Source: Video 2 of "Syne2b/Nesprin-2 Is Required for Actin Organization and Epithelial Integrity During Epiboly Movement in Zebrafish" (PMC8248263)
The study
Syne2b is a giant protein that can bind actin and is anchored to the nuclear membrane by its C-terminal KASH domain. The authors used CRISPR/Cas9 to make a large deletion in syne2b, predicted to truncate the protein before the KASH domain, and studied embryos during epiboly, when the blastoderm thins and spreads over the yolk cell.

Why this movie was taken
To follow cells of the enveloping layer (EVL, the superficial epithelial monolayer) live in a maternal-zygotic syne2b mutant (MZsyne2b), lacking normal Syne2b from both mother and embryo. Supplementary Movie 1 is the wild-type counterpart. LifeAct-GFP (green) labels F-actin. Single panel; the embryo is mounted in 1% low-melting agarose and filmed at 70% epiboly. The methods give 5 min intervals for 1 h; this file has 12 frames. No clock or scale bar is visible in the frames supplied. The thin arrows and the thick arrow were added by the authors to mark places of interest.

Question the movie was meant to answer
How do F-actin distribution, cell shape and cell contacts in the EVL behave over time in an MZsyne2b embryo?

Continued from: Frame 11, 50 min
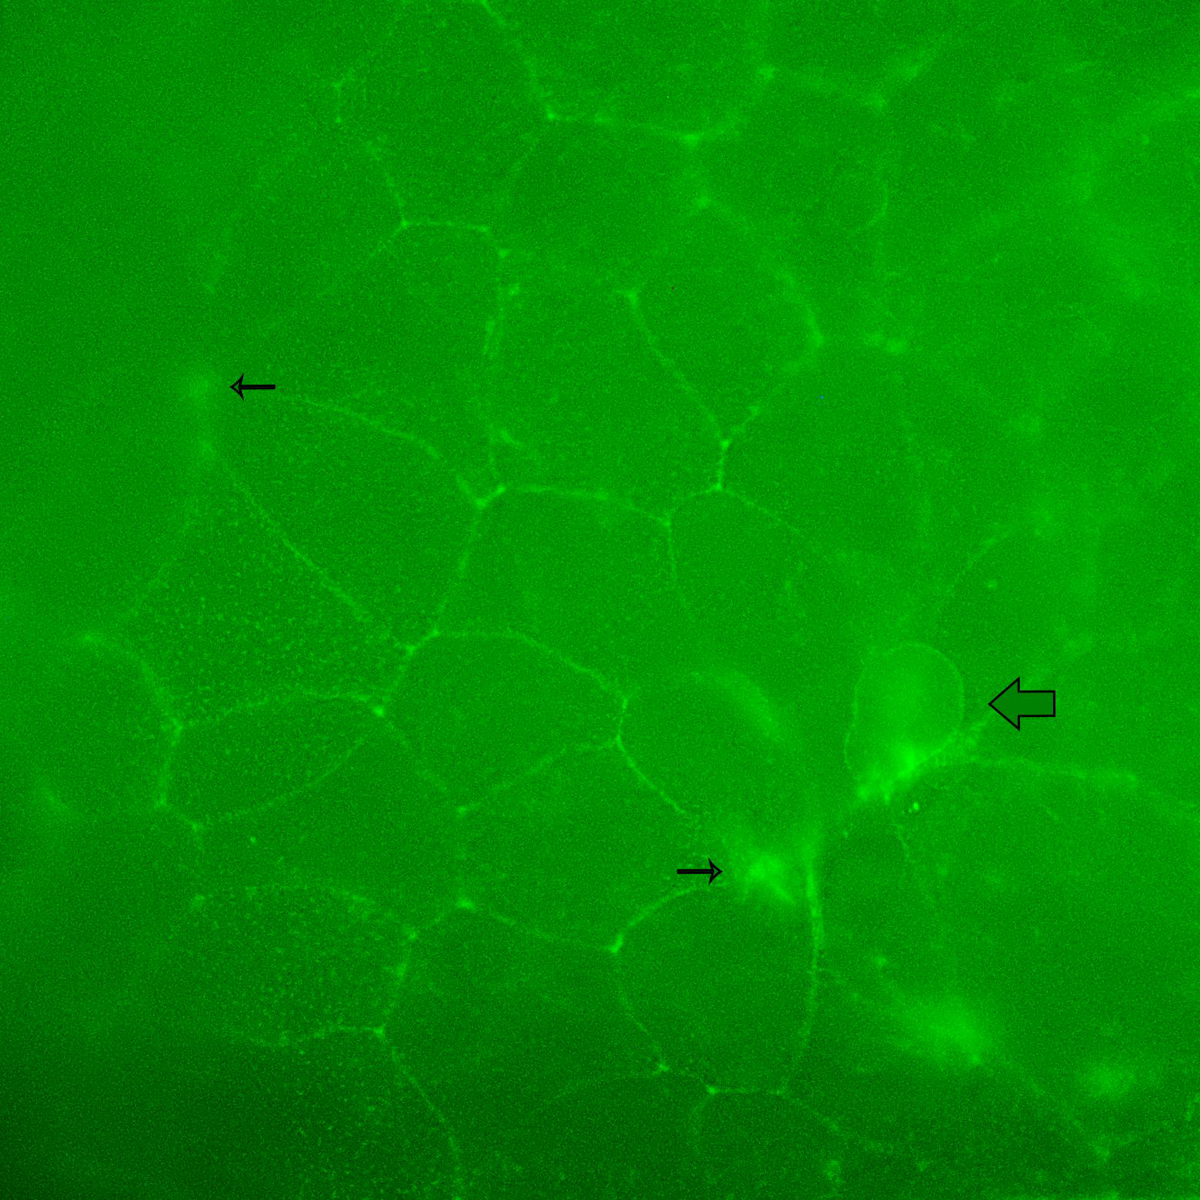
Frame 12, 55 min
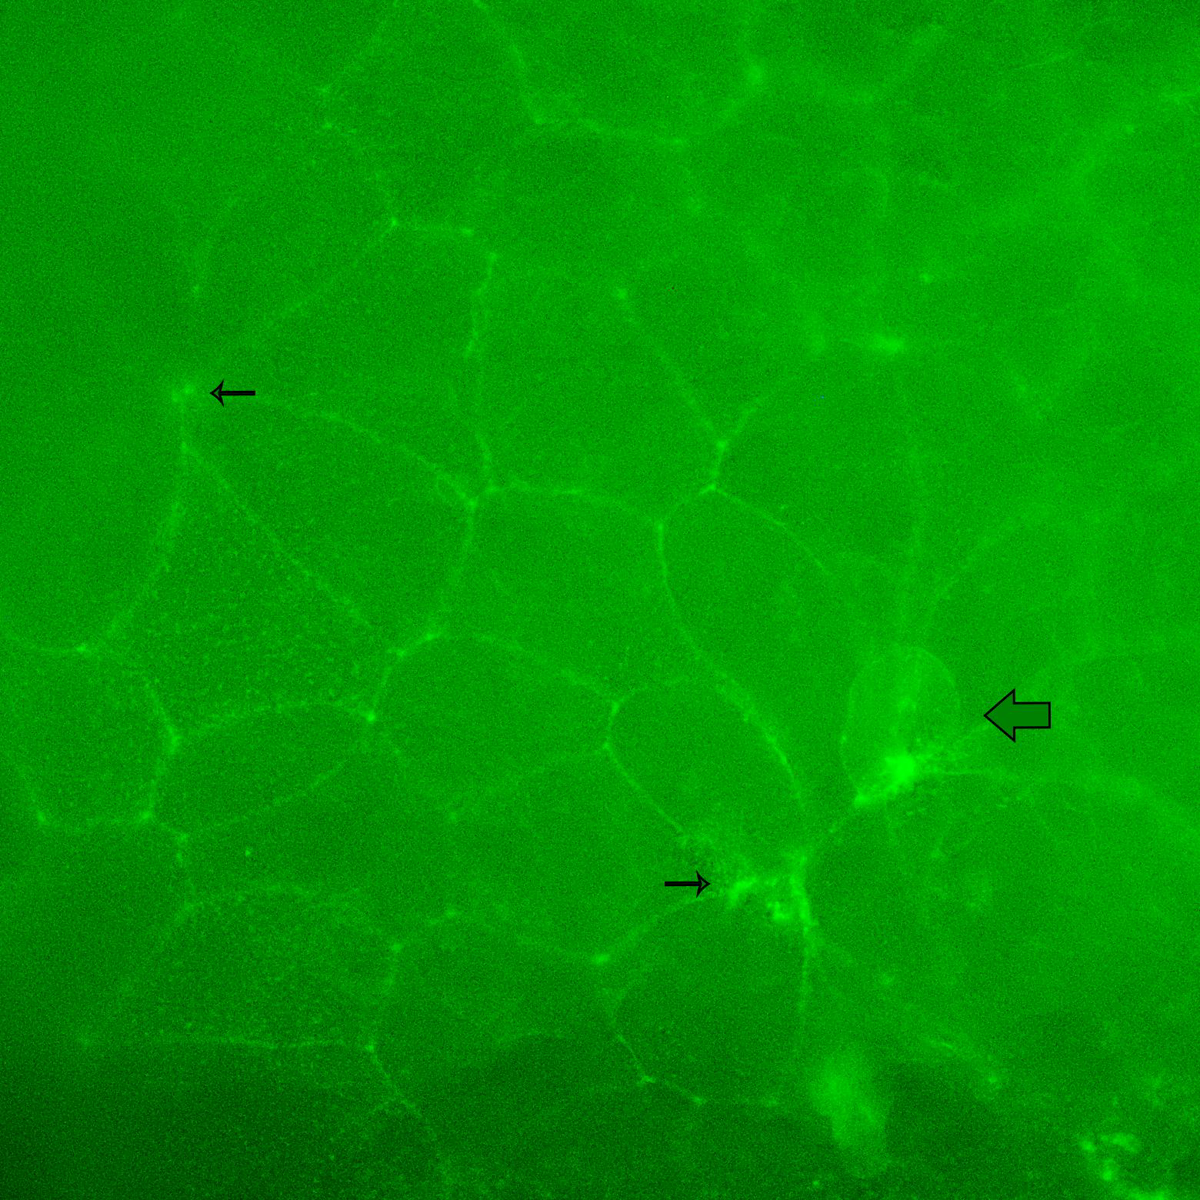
The contracted cluster stays joined to the sheet as the sheet keeps stretching. A thin, continuous F-actin junction now links the main focus to the patch at the round profile. This corrects the 50 min suggestion of rupture: the bridge has probably thinned under strain, and its gap was optical. The focus resolves into several clumps around a vertex. The rounded outline opposite now looks like a curved cell edge entering that vertex, so it need not be a separate bulge.

Inside the round profile, a junction from the animal side again seems to run through to the patch, favouring a rounded body at another depth, tethered at the patch. Its crest keeps about its original radius, so over 55 min it neither collapses nor comes free.

The hazy accumulation over the oblique junction is gone from there. A similar mass lies farther along and nearer the margin, again displaced far more than nearby vertices if it is the same one, so it was probably moving above or below the sheet.

The merged junction's fork appears nearer the focus, so zipping may have partly reversed. Marginal-side vertices still outpace animal-side ones, and visible contacts hold.

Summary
The EVL spreads as a junction-linked epithelium, and F-actin at its cell borders carries tension between cells. In zebrafish generally, a contractile actomyosin ring in the yolk syncytial layer tows the attached EVL vegetally (PMC8034978). Here the margin advances until it has left view by 50 min. Vertices near it move two to four times as far as most animal-side ones, so the sheet stretches as well as drifts.

F-actin is already concentrated in several plaques at 0 min, and tapered cells converge on the largest, as expected around a contracted site. From 5 min it resolves into a main focus and a patch at the round profile, with a neck between them at 30 min and a thick bar at 40 min. Their separation stays roughly constant to 40 min, then grows by about half by 55 min, when only a thin junction links them, so marginal pull probably stretched the cluster. Vegetal to it, two edges become one at 45 min, suggesting neighbour exchange. Sharply focused contacts show no open gaps, although focus shifts hide others.

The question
The movie answers this partly. In this MZsyne2b embryo, F-actin is uneven: junctional outlines coexist with dense plaques, up to about twice the contrast of the junctions, some lasting the hour. Cells vary in size, and those at the cluster taper or round up while the sheet stretches. Contacts remodel at 40–55 min. The authors mark the round profile as cell detachment; it is round from the first frame, lags behind the sheet and overlaps a junction, which fits a cell partly out of the epithelium, but it stays tethered and is not seen to come free.

The wild-type movie shows a closer-knit sheet of polygonal cells that lengthen toward the margin, with F-actin at junctions, vertices and small puncta. No dense plaque or rounded profile like these appears, although junctions also converge there at some vertices. Its margin advances about three to four times faster in image units, but scale and exact stage are not shown, and it is one embryo of each genotype. The comparison is consistent with Syne2b limiting actin plaques and keeping EVL cells in the sheet; it does not show that losing the nuclear anchor is the cause. Focus changes prevent absolute actin measurement.

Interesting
The upper lateral rosette seems to resolve. Its compact focus at 0 min becomes two vertices by 30 min, and their separation grows by about half by 55 min, roughly along the direction of spreading. In wild-type EVL, rosettes at the margin resolve in about 22 min on average, and more slowly in MZrab25b mutants (PMC8034978). Confidence is moderate to low because of focus; confocal stacks with a membrane marker and junction ablation would test it.

The round profile keeps nearly the same radius for 55 min but gains a tapered base at the patch by 40–45 min. It could be a stalled detachment, a stable dome, a contractility-driven stable bleb, as early zebrafish cells can form (PMC4328143), or an underlying rounded cell. Its persistence is clear, its identity uncertain; volumetric imaging with membrane, nuclear and cell-death markers would help.

The cluster elongates while remaining connected, so it may be a stiff, contractile site that slowly yields. Confidence is moderate for the separation, low for the mechanics. Myosin imaging, laser cuts beside the bridge and mild myosin inhibition could test this, with more wild-type and rescued embryos to assess Syne2b's role.

